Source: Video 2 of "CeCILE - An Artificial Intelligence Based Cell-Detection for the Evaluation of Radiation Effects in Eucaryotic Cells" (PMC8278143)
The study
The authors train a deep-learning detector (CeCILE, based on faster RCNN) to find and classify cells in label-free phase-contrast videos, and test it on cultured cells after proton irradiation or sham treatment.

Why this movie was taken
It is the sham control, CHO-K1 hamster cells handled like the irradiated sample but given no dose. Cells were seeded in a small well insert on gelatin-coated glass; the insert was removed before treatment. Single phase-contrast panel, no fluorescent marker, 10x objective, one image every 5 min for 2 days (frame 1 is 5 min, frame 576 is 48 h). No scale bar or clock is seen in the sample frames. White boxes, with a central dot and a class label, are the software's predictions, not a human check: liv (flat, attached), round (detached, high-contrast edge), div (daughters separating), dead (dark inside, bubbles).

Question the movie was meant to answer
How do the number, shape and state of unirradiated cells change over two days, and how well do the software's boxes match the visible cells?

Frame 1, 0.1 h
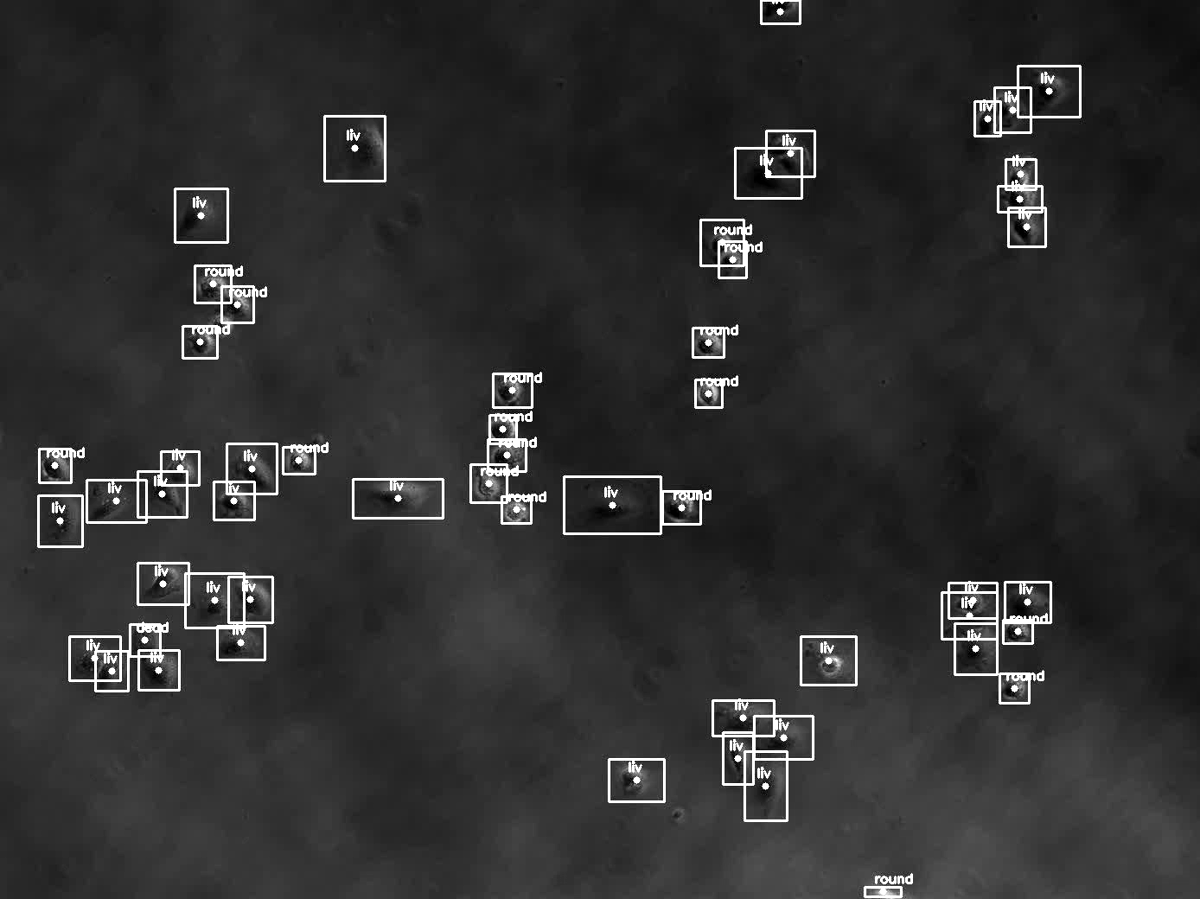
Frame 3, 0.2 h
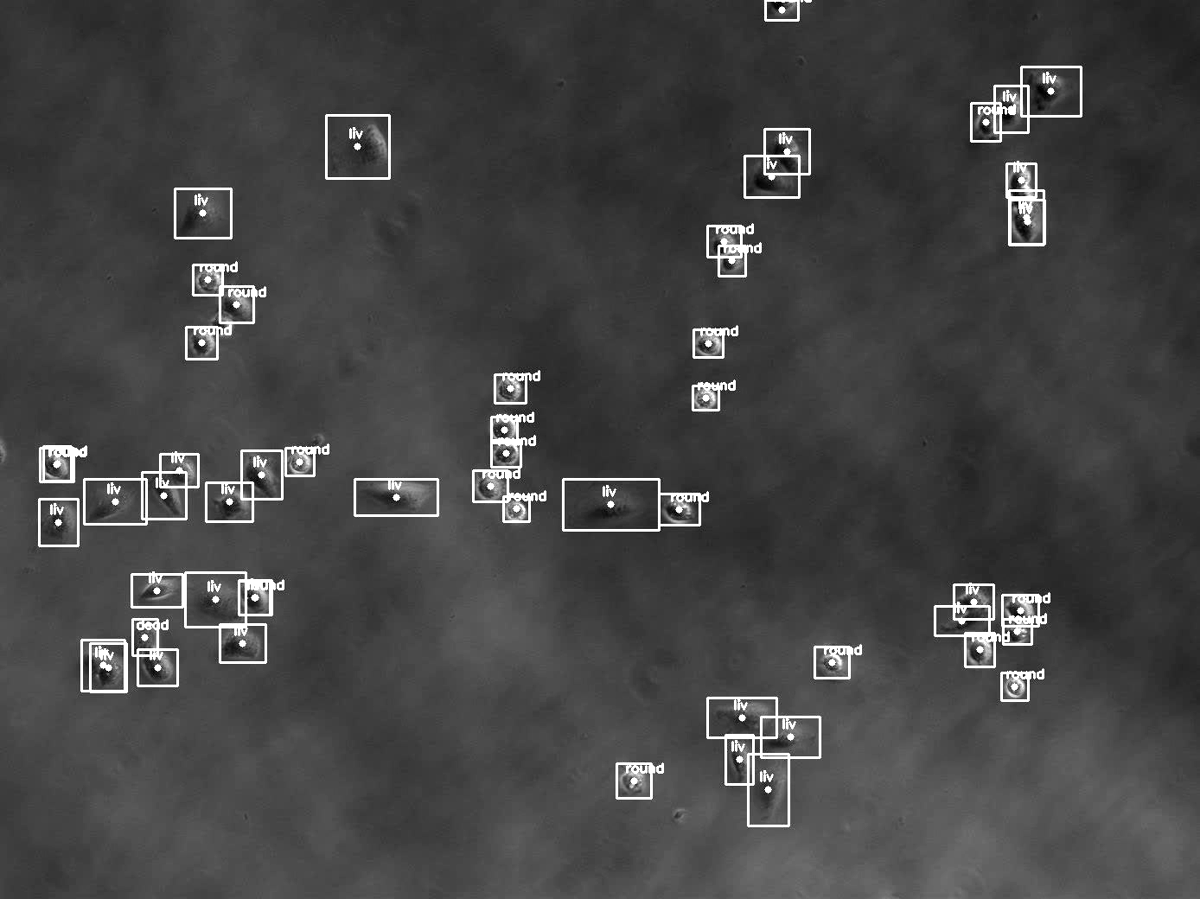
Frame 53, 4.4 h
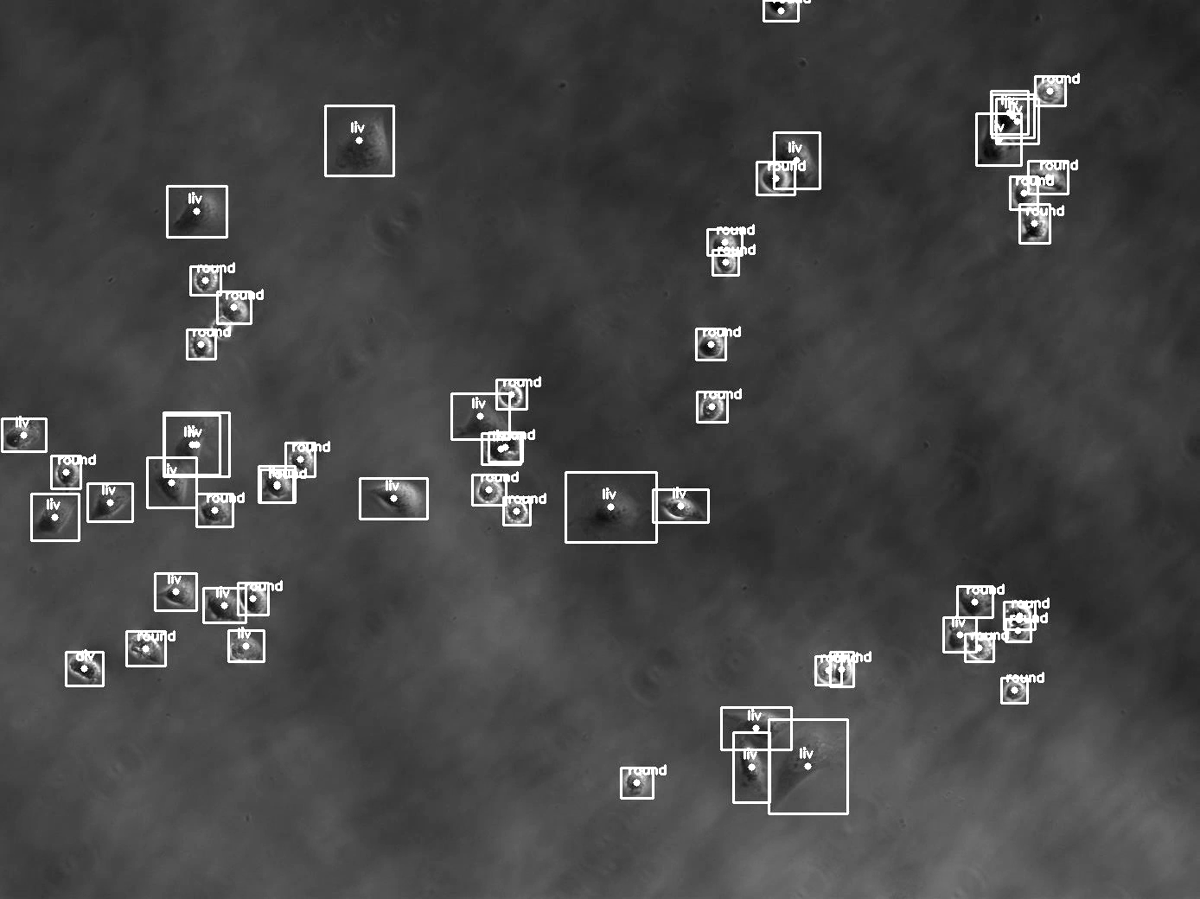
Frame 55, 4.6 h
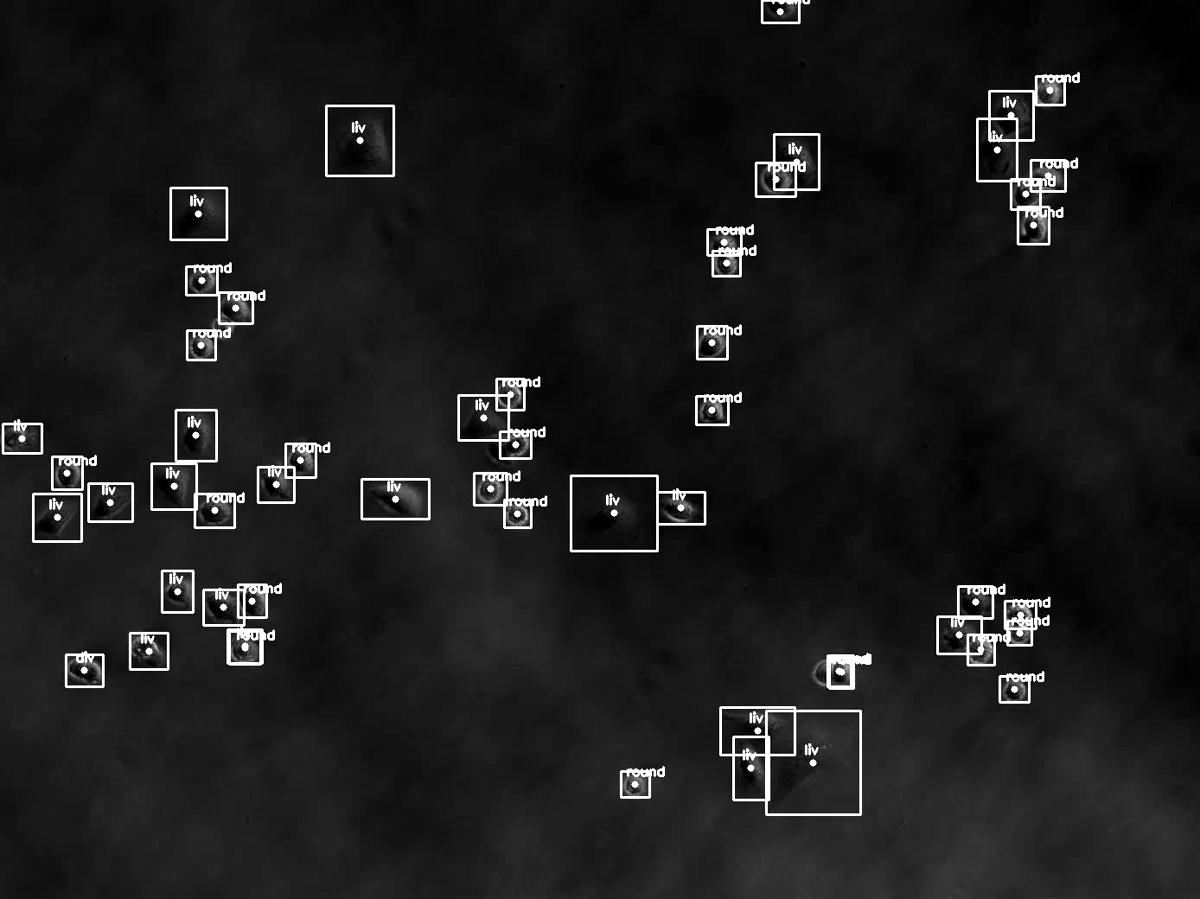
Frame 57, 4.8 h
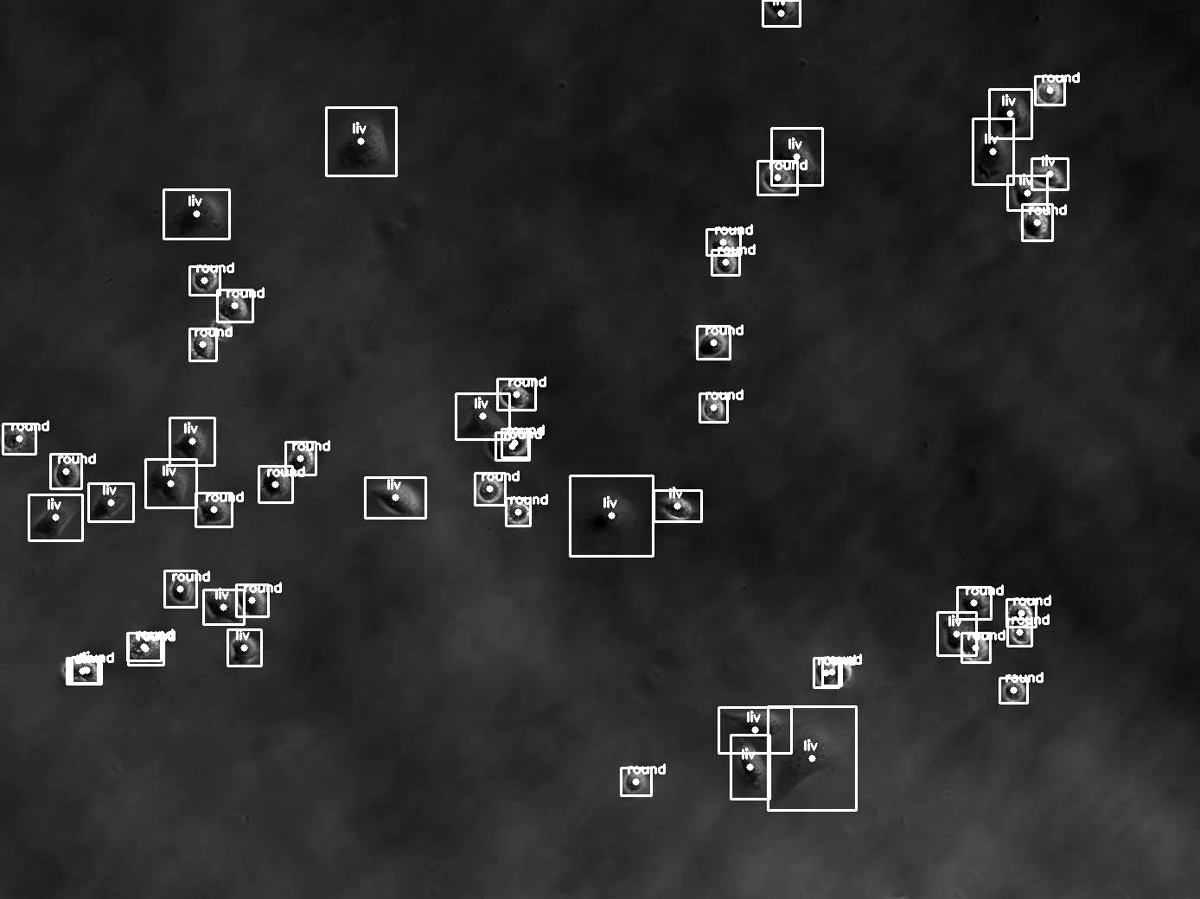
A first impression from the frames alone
A cell that stays mostly round for about 26 h divides, and one half spreads about 7 h later. Seen: this body stays compact and is mostly called round from the first frame until it splits at about 26.7 h. One half flattens by about 28.3 h. The other remains compact until it elongates and spreads at 33.0-33.7 h. Known: many adherent cells need spreading to pass G1, although CHO cells can be adapted to suspension growth. Inference: some cells may persist, and possibly progress through the cycle, while poorly spread, then recover adhesion. A classifier that treats persistent rounding as damage would misjudge such cells.

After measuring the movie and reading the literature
Hamster cells divide after many hours barely spread
One unirradiated hamster cell half-spread for some hours, drew back into a ball for about 13 hours and then divided, and one daughter flattened about 5 hours later than its sister; only 3 of 19 hand-picked compact bodies were seen to divide without first flattening, which fits what is already known about these cells.

One point goes against the finding as written. From about 3 to 13 h this cell was not a compact ball but lens-shaped, with a thin lamella; its box widened from 39 to 53 px and at 4-8 h it was called 'round' in only about 10% of frames. The first reader named a spread phase as a refutation. It was far less than in flat neighbours, but a cycle wholly without spreading was not shown, in this cell or in any of 19 bodies followed by hand.

The rest holds. It is one cell: its box was found in 319 of 319 frames before division, with small steps and no visitor seen. It was a near-sphere from about 13.5 h. At frames 318-321 (26.5-26.8 h) one ring lengthens and becomes two. One daughter begins to flatten at about 28 h, the other only at 33.0-33.7 h.

Two other cells divided while compact: a sham cell at 14.3 h and an irradiated one at 13.5 h. That makes 3 of 19 hand-picked bodies, and only one of them, sampled at intervals, showed no spread phase at all. At least five others spread with no division seen first, one irradiated cell retracted and was not seen to divide, and one sham body stayed compact to about 40 h. Long rounding therefore has several outcomes.

Growth while round is not shown: ring radius was 14.9 px at 13.8 h, about 13.5 px at 16-21 h, 15.2 px at 25.8 h and 14.3 px in the last bin. No cycle marker exists, so a long mitosis (about 15%) or a G2 hold (about 12%) stays open. The best explanation, about 70%, is poor attachment in a line that barely needs anchorage, with some interphase passed while round; that handling caused the rounding is inference.

The paper plots round cells rising to 55% of the starting number by 5 h, blames handling for the early standstill in number, and counts round cells as vital. It shows no such single-cell history in what I read; Figure 5 was not opened. Its transition diagram has no path from spread to round and back without division.

The nearest paper opened shows drug-rounded CHO cells entering S phase and, in synchronised cells, re-spreading after 20 h; CHO-K1 also grows in suspension. The biology is known. What is left is one untreated history and one pair of sisters about 5 h apart. A FUCCI and chromatin label would decide: condensed chromosomes from 13.5 h would refute the main reading.

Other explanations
1. Prolonged mitosis from about 13.5 h. About 15%. For: spherical, bright-edged, no clear net growth. Against: retraction takes hours; the interior looks granular until about frame 305 and clear with a smooth edge only at about 310-318 (judged by eye); no treatment. No chromosome label, so not excluded.
2. S already finished before rounding, cell held in G2 while round. About 12%. For: birth unseen, partly spread phase at 3-13 h. Against: no known reason for a 13 h hold in a sham cell; but with no marker this is not testable here.
3. Visitor or two stacked cells. Below 3%. Against: track, one ring at 310-318, ring elongation at 319.
4. Label artefact: the paper's largest confusion is round versus liv. It affects the words 'mostly called round', not the shapes in the pixels.
5. Late spreading of the upper daughter set by arriving neighbours: open, untested. Neighbours crowd it from about frame 364; irradiated body a also spreads when a neighbour arrives.

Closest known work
NEAREST: PMC3535415 (opened, passages). CHO and N2A cells rounded by actin inhibitors enter S phase; synchronised cells kept rounded 20 h, with cycle completion scored by two nuclei, re-spread within 1 h of wash-out; the authors propose cells can commit to a new cycle rounded. Same: cycle progress without spreading, then recovery. Differs: drugs, markers, cleavage blocked. Left as new: an untreated single-cell shape history with a completed split and sisters about 5 h apart in spreading (one pair).
PMC1968545 (opened, passages): CHO-K1 grows efficiently in suspension; population level.
PMC10742313, CeCILE 2.0 (opened, passages): tracked cells, mean cycle about 11.8 h, range in sham 6.7-14.7 h; no persistent-round history in the passages read.
PMC10165398 (abstract only): interphase cells round after partial loss of adhesion.
PMC3741384 (abstract only): cells with a defective G1 checkpoint cycle in suspension with uncompleted cytokinesis.

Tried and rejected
Free-centre ring fitting was contaminated by drawn boxes and replaced by a dot-centred masked profile. An earlier reading that the ring grew during the spherical phase was withdrawn: the radius was already 14.9 px at 13.8 h, and the last bin falls to 14.3 px. Box widths at 15-17 h rejected as line-crossing artefacts. Whole-frame correlation is uniformly low (0.33-0.43 in most frames, one dip to 0.10 near frame 329, after the split), so it is not a usable splice test; continuity rests on the local track. Irradiated cell b was suspected to divide at 14 h; full-rate frames show spreading only. The fate of sham body P after about frame 540 could not be resolved.

